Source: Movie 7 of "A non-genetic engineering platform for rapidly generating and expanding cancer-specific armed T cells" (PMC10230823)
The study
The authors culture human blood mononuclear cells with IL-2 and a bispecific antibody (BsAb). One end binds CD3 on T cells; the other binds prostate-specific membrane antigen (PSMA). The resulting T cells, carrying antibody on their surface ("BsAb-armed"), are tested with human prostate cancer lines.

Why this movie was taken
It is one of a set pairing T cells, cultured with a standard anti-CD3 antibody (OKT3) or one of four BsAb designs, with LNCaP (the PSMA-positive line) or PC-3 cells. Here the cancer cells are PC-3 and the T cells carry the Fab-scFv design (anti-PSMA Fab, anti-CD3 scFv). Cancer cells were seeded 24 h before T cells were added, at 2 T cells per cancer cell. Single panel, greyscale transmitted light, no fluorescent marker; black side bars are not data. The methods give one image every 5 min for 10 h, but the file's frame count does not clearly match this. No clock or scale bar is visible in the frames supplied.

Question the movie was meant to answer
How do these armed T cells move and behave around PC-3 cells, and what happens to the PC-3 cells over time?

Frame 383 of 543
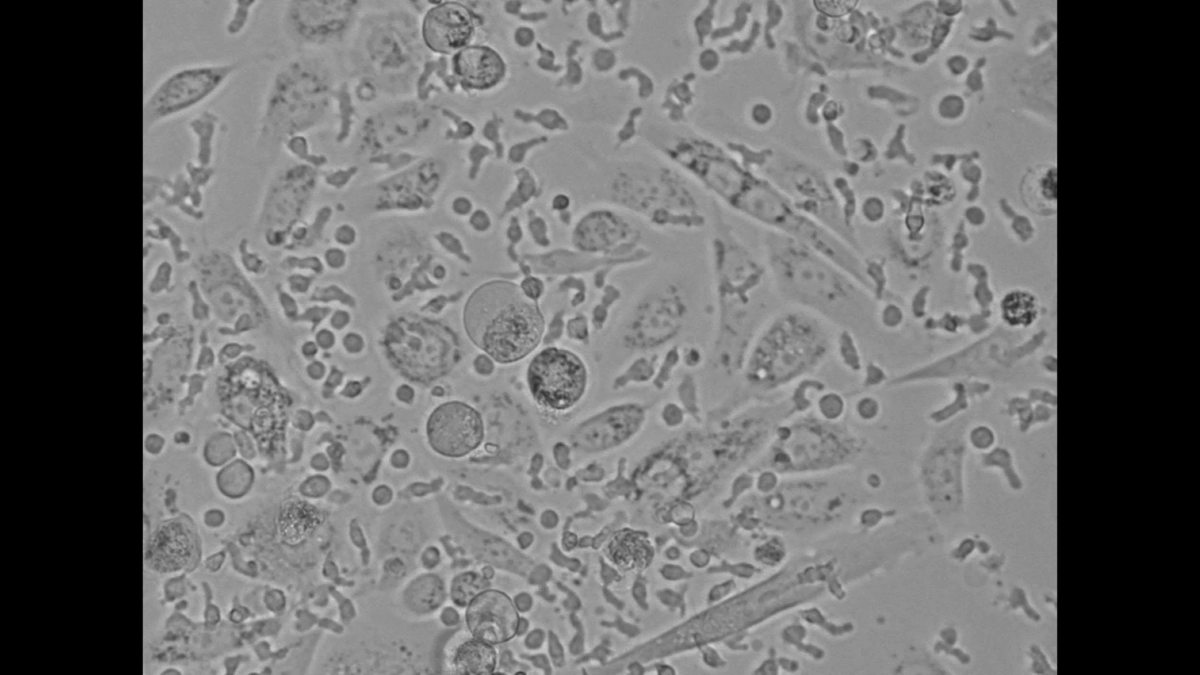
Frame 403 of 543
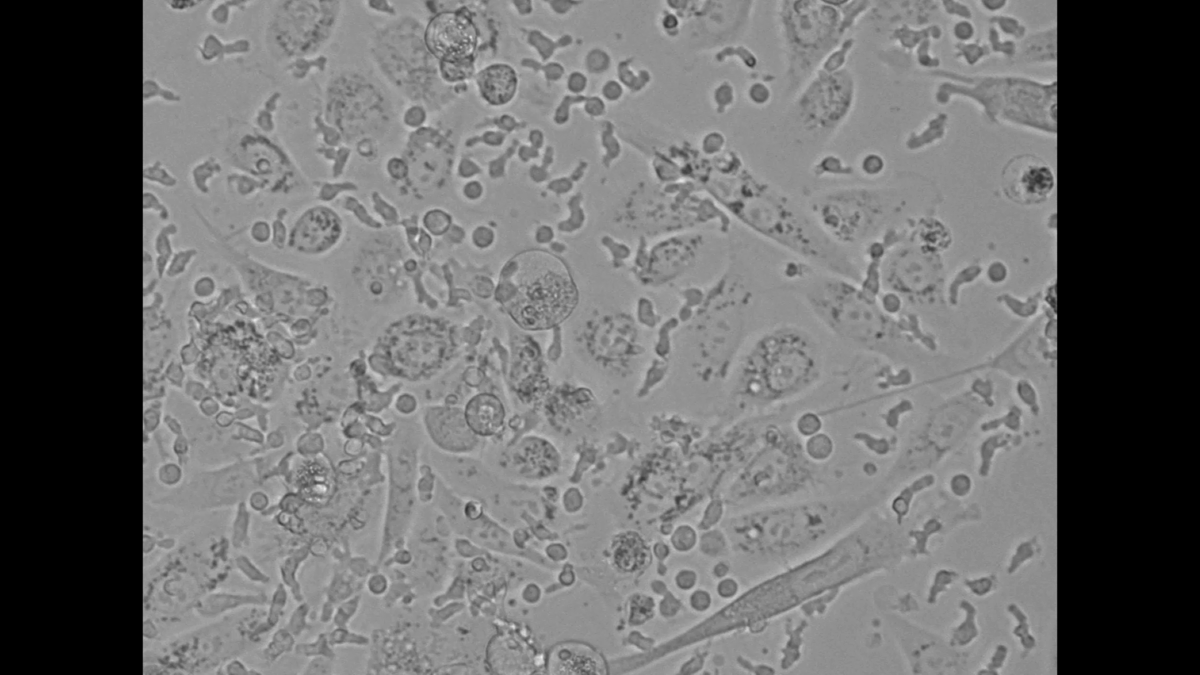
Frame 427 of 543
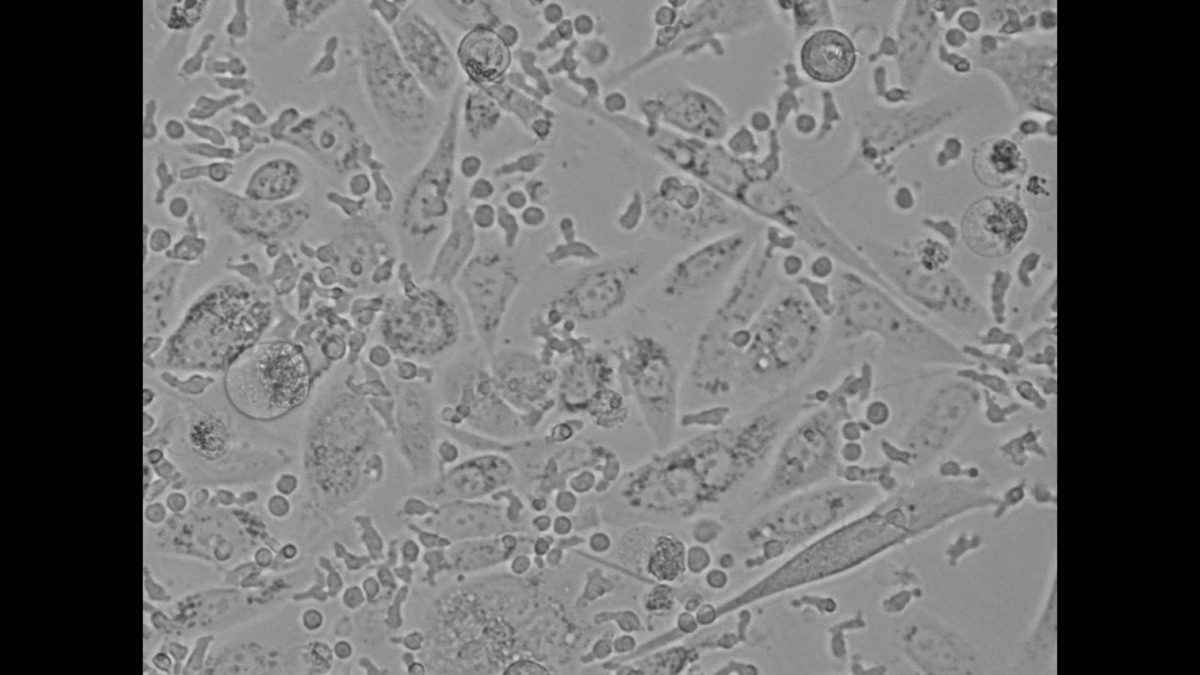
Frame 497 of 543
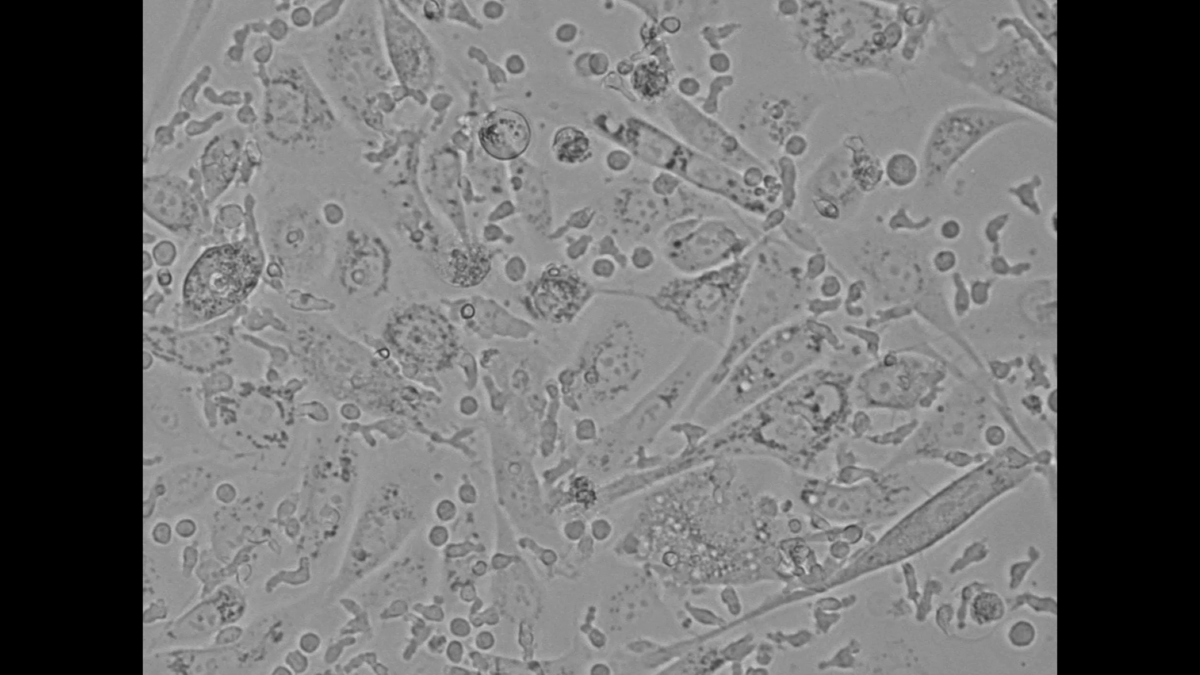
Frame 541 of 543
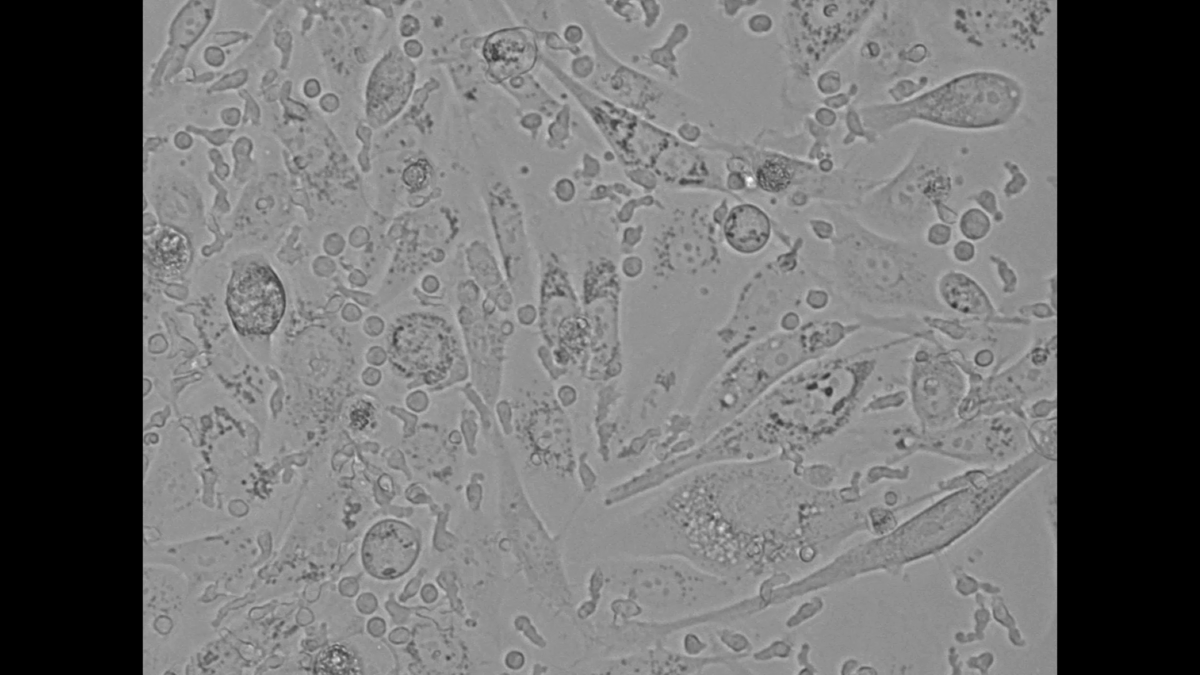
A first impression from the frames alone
Probable sister cells stay paired and are joined by a thin strand long after cleavage; the rounded one then respreads beside its partner. The ring-granuled cell cleaves at 391-396. In the sampled frames (403, 417, 427, 433, 448, 463, 479) two similarly granular cells stay close together in the same area. At 494-497 one is a rough ball joined by a thin taut strand to its granular neighbour, and by 541 two granular cells lie flat side by side. If these are the same sisters, the strand could be an unresolved intercellular bridge from incomplete abscission, which would mechanically couple the cells. It could also be a retraction fibre or a new adhesion tether. The notes describe the division and the tethered ball separately and do not link them. The sister identity is inferred from position and granularity.

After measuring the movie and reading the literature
Sister cancer cells part, trail a thread, reunite
In one pair of newly divided prostate cancer cells, the two sisters moved apart hours later with a thin thread between them and came back together after it had faded; the thread looks more like a stretched cell tail than an uncut bridge left from the division, but this was not tested with markers.

No marker or cutting test is possible on this file, and the one measurement meant to test for an earlier strand was spoiled by T cells and cell edges. What follows rests on one sister pair and one strand.

Two granular PC-3 cells near the centre are sisters. Their parent rounds at 364-367 and cleaves at 391-394. I followed both daughters by eye to the end. The left one carries a bubbly ball, probably debris or a corpse, present on the parent from about 331 and still visible at 541. It explains much of the 'rough ball' look, although the cell also compacts at 496-499 and elongates afterwards.

The sisters do not simply stay paired. Hand-read nucleus distance rises to 108 px at 418, falls to 54-71 px at 430-478, climbs to 164 px at 502-505 and drops to 56 px at 541.

The strand is visible in six successive images, 490-505, and gone by 514. Its ridge score exceeds the background 95th percentile in five of these six. Its birth is the main evidence. At 421-427 an open gap shows no resolved continuous thread; close contact returns; at 487 the left cell's broad rear reaches its sister, then becomes a taper, a thread and a faint filament as the cell moves away. That is how a retraction tail forms. I put this at about 78%.

Several results count against certainty. Ridge scores before 490 were also high, a faint streak lies in the gap at 424, T cells hide parts of the gap, and about 3 h after cleavage (if 5 min per image) is within the range where slow bridges are known. A persistent bridge keeps about 15%.

Mechanical coupling is not supported: the cells return at 508-541, when the thread is at most a trace. Why they return is untested.

Elsewhere, one Movie 10 tail followed in time thinned and was lost without a division in view, and thin tails appear in stills of Movies 8 and 9. No other-movie sister pair was followed. A second Movie 7 sister pair stayed adjacent to about 464 without a seen strand.

The source passages read, Fig. 3 and the S6 legend do not mention this; the S6 image could not be opened. The nearest paper already shows connecting, thinning and breaking bridges in prostate cancer lines. Only the known sisterhood and later reunion of one pair is left as new.

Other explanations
1. Midbody bridge persisting from the division, stretched into view at 490: about 15%. For: true sisters; 33-38 images after cleavage is about 2.75-3.2 h if 5 min per image, later than 1.5 +/- 0.5 h in HeLa but far below 8.2 +/- 3.8 h in naive ES cells (PMC7594744); streak at 424 and an obscured gap. Against: no continuous strand resolved at 421-427, broad tapered start at 487-490, no resolved midbody.
2. Tunnelling nanotube made by cells moving apart: shape and kinetics cannot separate it from a retraction tether. A sub-case of the best explanation; true cytoplasmic continuity about 10-15%, untested.
3. T-cell tail or chance overlap: under 3%. T cells touch the line at 499-502, but at 496 the thread joins the two granular cells with no T cell on it.
4. Image artefact: under 2%. Present in six successive distinct images and moves with the cells.
5. Not sisters: under 5%; tracking was by eye, with T cells crossing.

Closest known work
NEAREST: PMC11762852 (opened by passages). Prostate cancer cells including PC-3 form nanotubes and cell bridges that connect and break, and short wide bridges extend into long thin ones (PC-3 with macrophages). Same: cell type, wide-to-thin change. Different: no sister lineage; fluorescent transfer shown. Left as new: only that the two partners here are known sisters that later re-met, in 1 pair.
PMC13237313 (opened by passages): review naming cell dislodgement as one of two nanotube formation modes. Same kinetics; molecular review.
PMC7594744 (opened by passages): sister ES cells joined by bridges long after division; tubulin and midbody markers used. Precedent for the first reader's idea.
PMC5702049 (opened by passages): in gut organoids 70% of sisters stay neighbours, 30% separate; no reunion in passages read.
PMC6534589 (not opened, abstract only): stress-induced nanotubes in prostate cancer.

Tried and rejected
Automatic thin-line search: 51, 75, 61 and 79 hits in Movies 7-10, but crops show mostly cell bodies and edges, so it is not a tether rate. Ridge score before 490 and at 508/520: above background but confounded by T cells and edges; it supports neither side. A second Movie 7 division (pale cell, 386): daughters stay adjacent until about 464 with no strand seen; too crowded after that. That is 1 pair, too few to say how usual pairing is.

